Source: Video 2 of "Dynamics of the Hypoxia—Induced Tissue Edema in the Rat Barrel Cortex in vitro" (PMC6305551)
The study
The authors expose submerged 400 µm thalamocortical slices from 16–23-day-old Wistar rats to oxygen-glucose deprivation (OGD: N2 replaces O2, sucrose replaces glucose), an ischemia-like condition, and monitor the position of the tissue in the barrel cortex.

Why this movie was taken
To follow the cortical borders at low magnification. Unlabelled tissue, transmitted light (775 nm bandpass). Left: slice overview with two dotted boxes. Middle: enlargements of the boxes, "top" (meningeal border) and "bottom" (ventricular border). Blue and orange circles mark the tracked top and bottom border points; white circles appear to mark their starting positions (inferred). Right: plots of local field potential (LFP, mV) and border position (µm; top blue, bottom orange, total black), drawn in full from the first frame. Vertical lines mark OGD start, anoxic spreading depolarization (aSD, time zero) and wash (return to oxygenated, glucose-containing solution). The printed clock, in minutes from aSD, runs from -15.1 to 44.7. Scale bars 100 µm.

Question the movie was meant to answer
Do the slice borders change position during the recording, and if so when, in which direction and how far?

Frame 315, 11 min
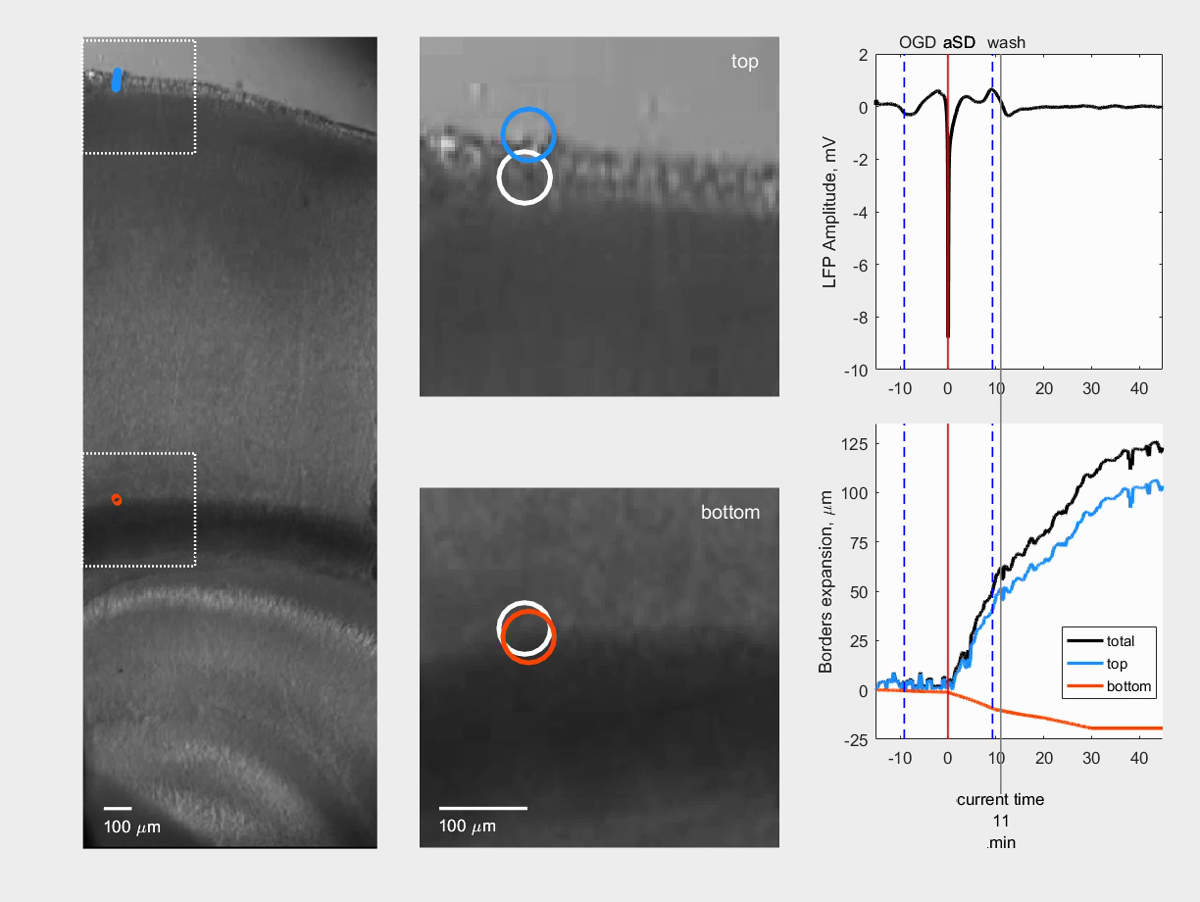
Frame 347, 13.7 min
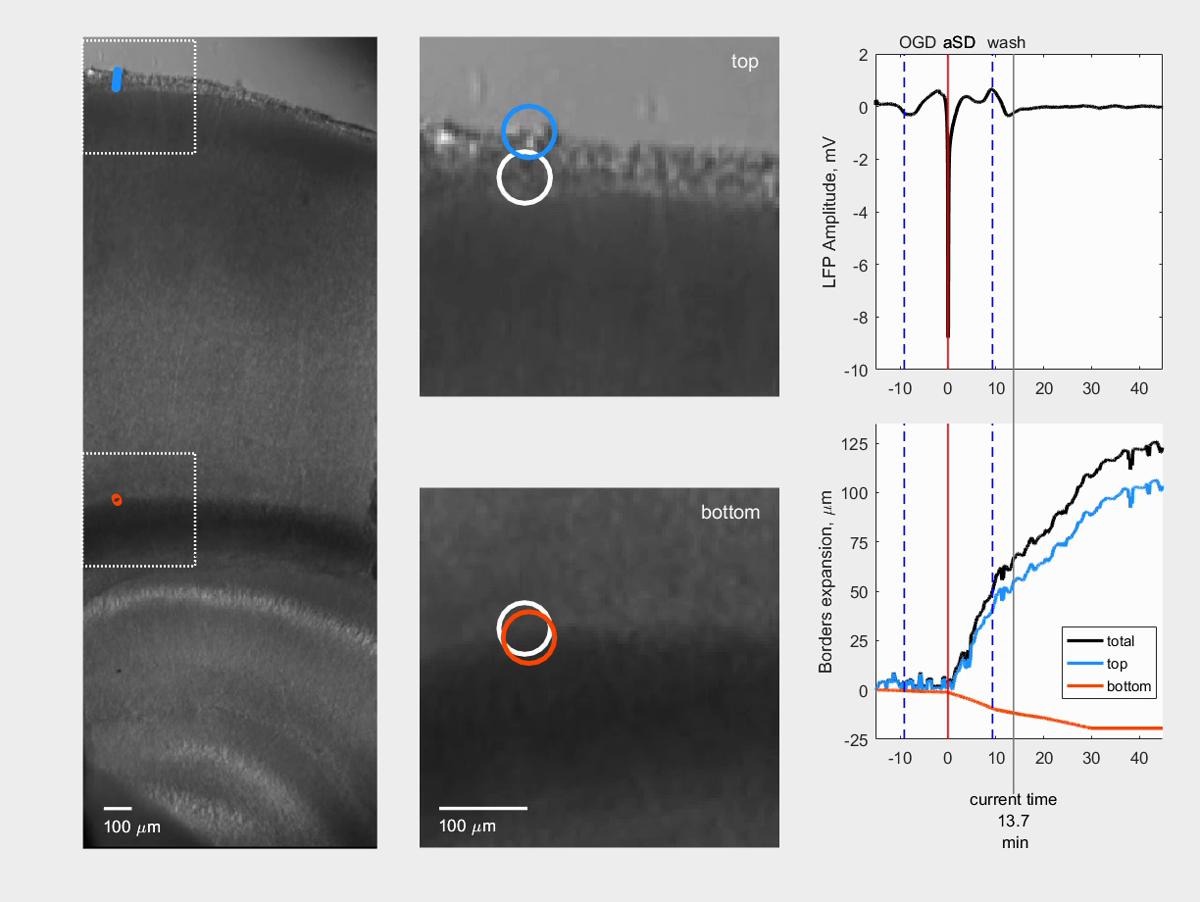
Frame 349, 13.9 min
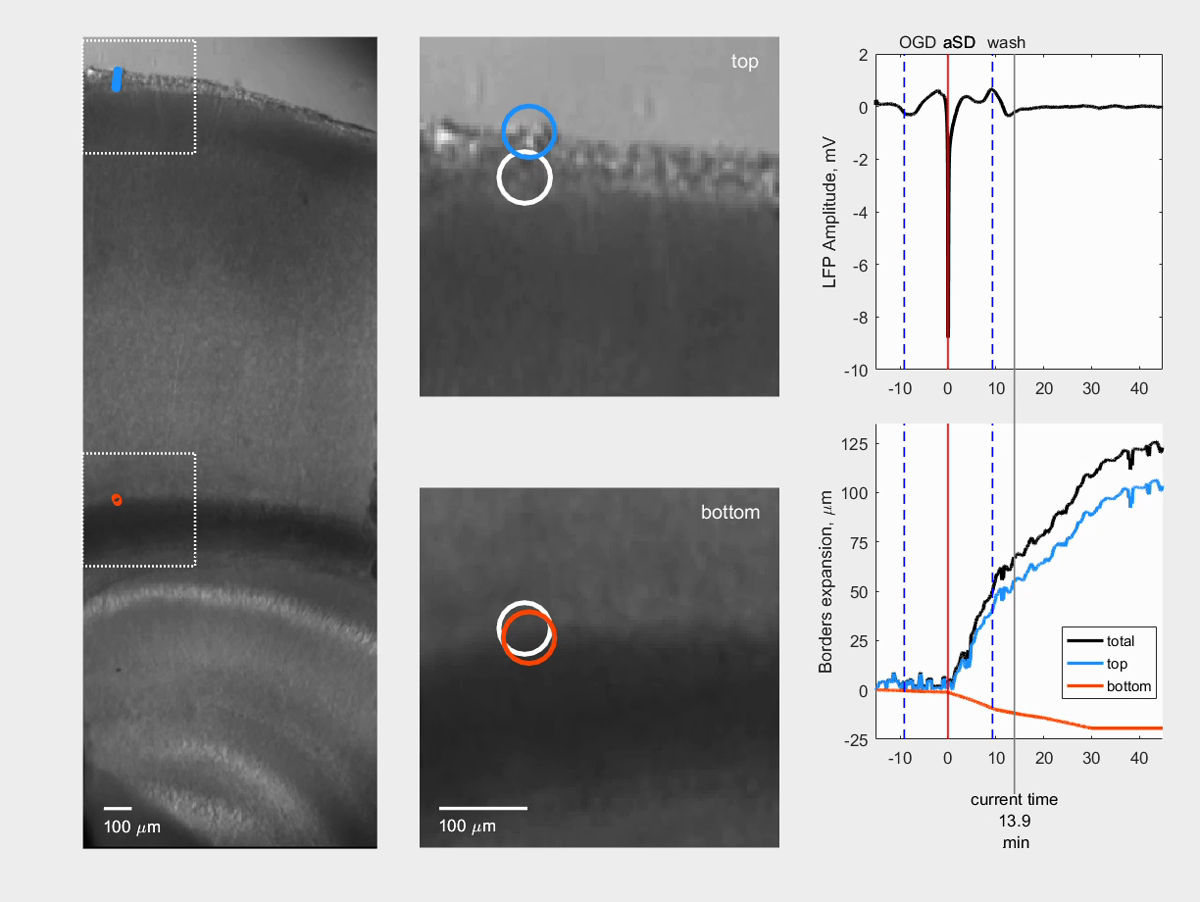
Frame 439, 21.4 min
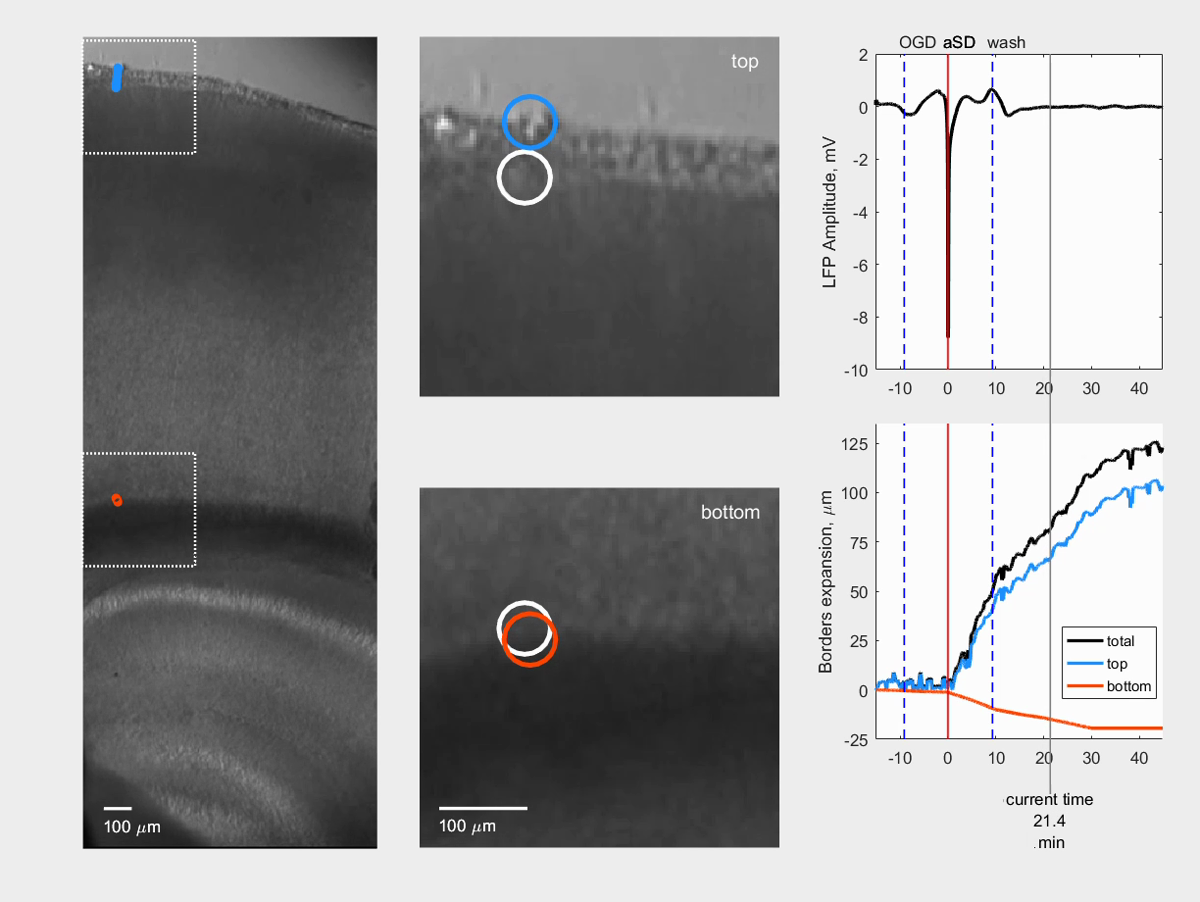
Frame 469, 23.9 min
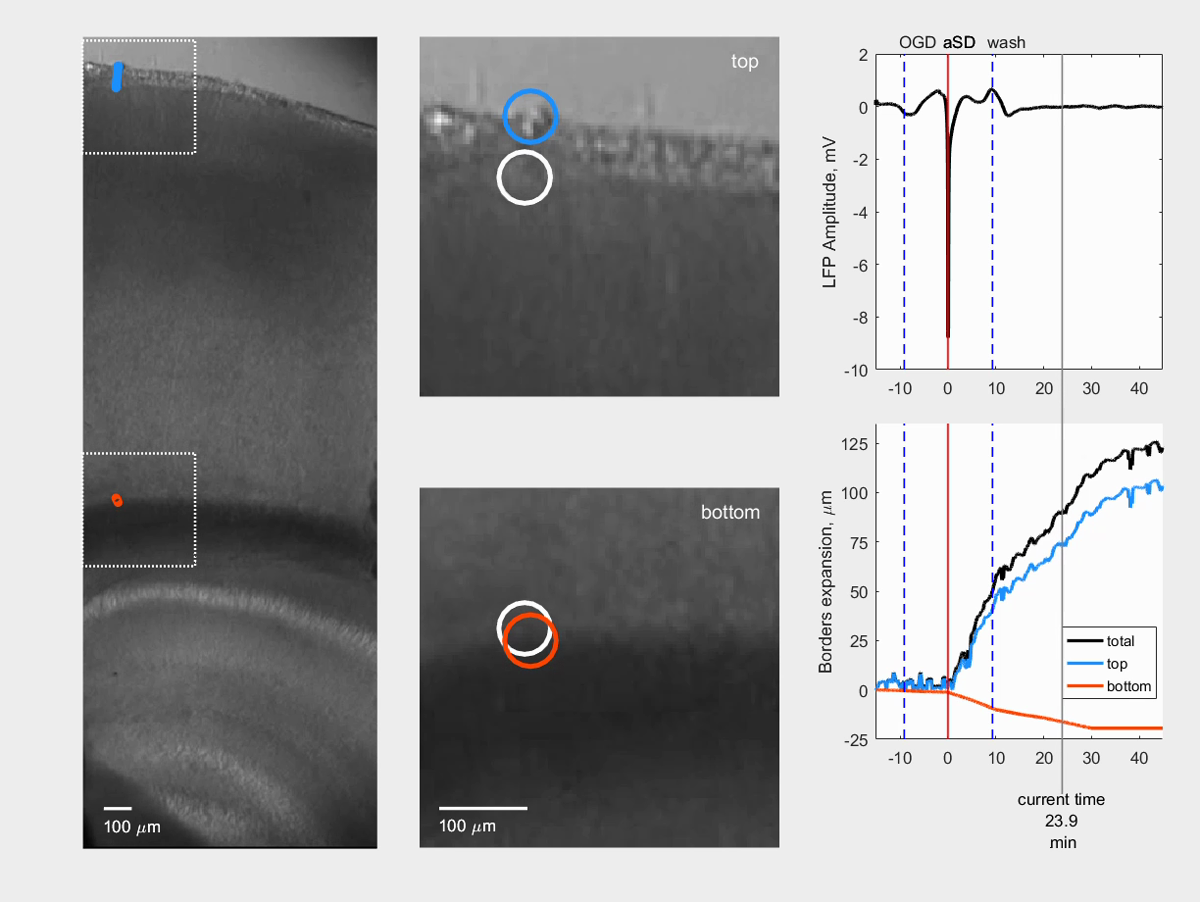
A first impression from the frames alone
Widening continues through more than 35 min of wash, slowing smoothly with no break at reoxygenation. The strip moves at about 4-5 µm/min around the wash mark, slows to 2-3, then about 1, then 0.5-1 µm/min, and never retreats. The LFP is nearly flat for most of this time. A brief wave therefore precedes a change in tissue size that outlasts both the wave and the energy deprivation. Inferred causes include salt loading that damaged pumps cannot reverse, trapped anions, and injury on reperfusion. The smooth decay resembles relaxation toward a new equilibrium set at aSD more than a process controlled by oxygen supply.

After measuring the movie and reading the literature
Slice keeps swelling after oxygen and glucose return
After an oxygen- and glucose-starved brain slice suffers its depolarization wave, its edge keeps moving outward for more than 35 minutes after normal solution returns, but in this one slice it slows to less than half its earlier speed starting within about four minutes of the return, rather than seamlessly.

The decisive tests - wash at other times, no wash, no depolarization - are not in any movie, so cause is untested here. What can be checked is the movement itself, in one slice.

When cortical slices lose oxygen and glucose they depolarize in a single wave and then swell. The first reader noticed that swelling outlasts the return of oxygen and glucose, and proposed that it slows smoothly, with no break, as if relaxing to an equilibrium set by the wave.

The first half is right. By three measures the meningeal strip had moved 37-41 µm at wash and 87-90 µm at the end, with no retreat. Deep cortex moves the opposite way, so this is expansion rather than stage drift, and a synthetic ramp was recovered to within 5 µm.

The second half does not hold. The correlation track advances at 4.0 µm/min up to wash, 3.3 over the next four minutes, then 1.9, ending at 0.8. A straight line followed by relaxation beats a single exponential on 3 of 3 tracks; none of 60 simulated exponentials per track matched the gain. The break falls 1-4 min after the wash mark; the printed trace puts it almost on the mark. Bath-corrected transparency also falls faster from about 10-11 min, though several layers were already declining. The printed bottom trace, made of straight segments, cannot help.

Several results warn against making this a rule. In Video 1 one object slows after wash and another does not at first. In Video 3 the surface keeps rising for some minutes after wash without slowing, then dips. Fig. 4C height rises through wash, and the group width curve bends gradually. A sigmoid swelling process or a mechanical limit could give the same bend. Salt loading, trapped anions and reperfusion injury are untested; net acceleration on reperfusion is disfavoured for this border because the speed falls.

The main finding belongs to the source paper: its abstract, results and Fig. 2 report expansion continuing during reperfusion, with group data from 21 slices. A later paper from that laboratory again measured border expansion with varied reperfusion delays. What is left is an unremarked detail from one slice: expansion slows two- to three-fold at or shortly after wash. Aligning existing records on wash time instead of on the wave would decide it. The original finding scores low: real in its core, already published, and mistaken about the missing break.

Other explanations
1) Smooth relaxation fixed at aSD (the first reader's view). For: long tail, gradual group curve. Against: near-constant speed for 8-13 min; single exponential worse on 3 of 3 tracks and 0 of 60 simulations per track mimic it. As a single exponential about 0.1; a sigmoid process independent of wash about 0.3 - it could give the same break and is not excluded.
2) Mechanical limit: slice held at its distant borders (Methods), deep border nearly stalled after about 12 min, swelling diverted into height, which keeps rising in Fig. 4C and Video 3. About 0.2 as the main cause of slowing.
3) Drift, focus or tracking artefact producing the displacement: about 0.03 (opposite motion, three measures, synthetic recovery). Defocus or brightness change could still shift the break time by minutes, and might explain 9.75 vs 11-14 min.
4) Reperfusion injury accelerating border swelling: speed falls, so net acceleration about 0.03 here; a contribution to the tail is not excluded.
5) Trapped anions or Na+ loading: compatible, untested; no ion data.

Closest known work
Nearest: PMC6305551 (source, opened): same slice, same conclusion of expansion through reperfusion. Left over: a before/after-wash rate comparison and the 30-44.7 min stretch, in one slice.
PMC7643106 (opened, passages; plot not viewed): same preparation, aSD-triggered border expansion averaged in its Fig. 1d, with varied reperfusion delays; survivor neurons tended to have later, smaller expansion (not significant). It argues aSD is not immediately terminal. In the passages read there is no rate comparison across wash.
PMC10216112 (opened, passages): cerebellar OGD swelling by transmittance and extracellular volume; Bergmann soma volume falls and partly recovers on reoxygenation. Different tissue, no border tracking.
PMC8884062 (opened, passages): review of spreading depolarization and neuronal cytotoxic oedema near Gibbs-Donnan equilibrium, reversible at first; covers the proposed mechanism generally.
PMC10471688 and PMC4247955 (abstracts only): chloride entry in hypoxic neuronal swelling; oedema during in vivo reperfusion.

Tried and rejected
Tests needed but impossible here: wash before aSD, wash at several delays, no wash, no aSD, low chloride, Na+ imaging.
Failed or rejected: a check (memory), a check (missing module), a check (no output; redone as). Early digitisations of the printed curve were contaminated by legend and dashed lines (rms 3-6 µm) and were replaced (rms 1.8). Bath specks and low-correlation mid-cortex patches were not used. The lower edge spikes at aSD and near 11.5 min. Edge tracks are slower at 1.5-5.5 min (3.0-3.1) than at 5.5-9.4 (3.6-4.5), so 'constant speed' before wash is clean only for the correlation track. The raw transparency drop at 12-14 min partly reflected a bath brightness fall; bath division moved it earlier, to about 10-11 min, and shows decline already under way in L1, L2/3 and L4. Video 3's screen height was measured on re-check and did not support early slowing.

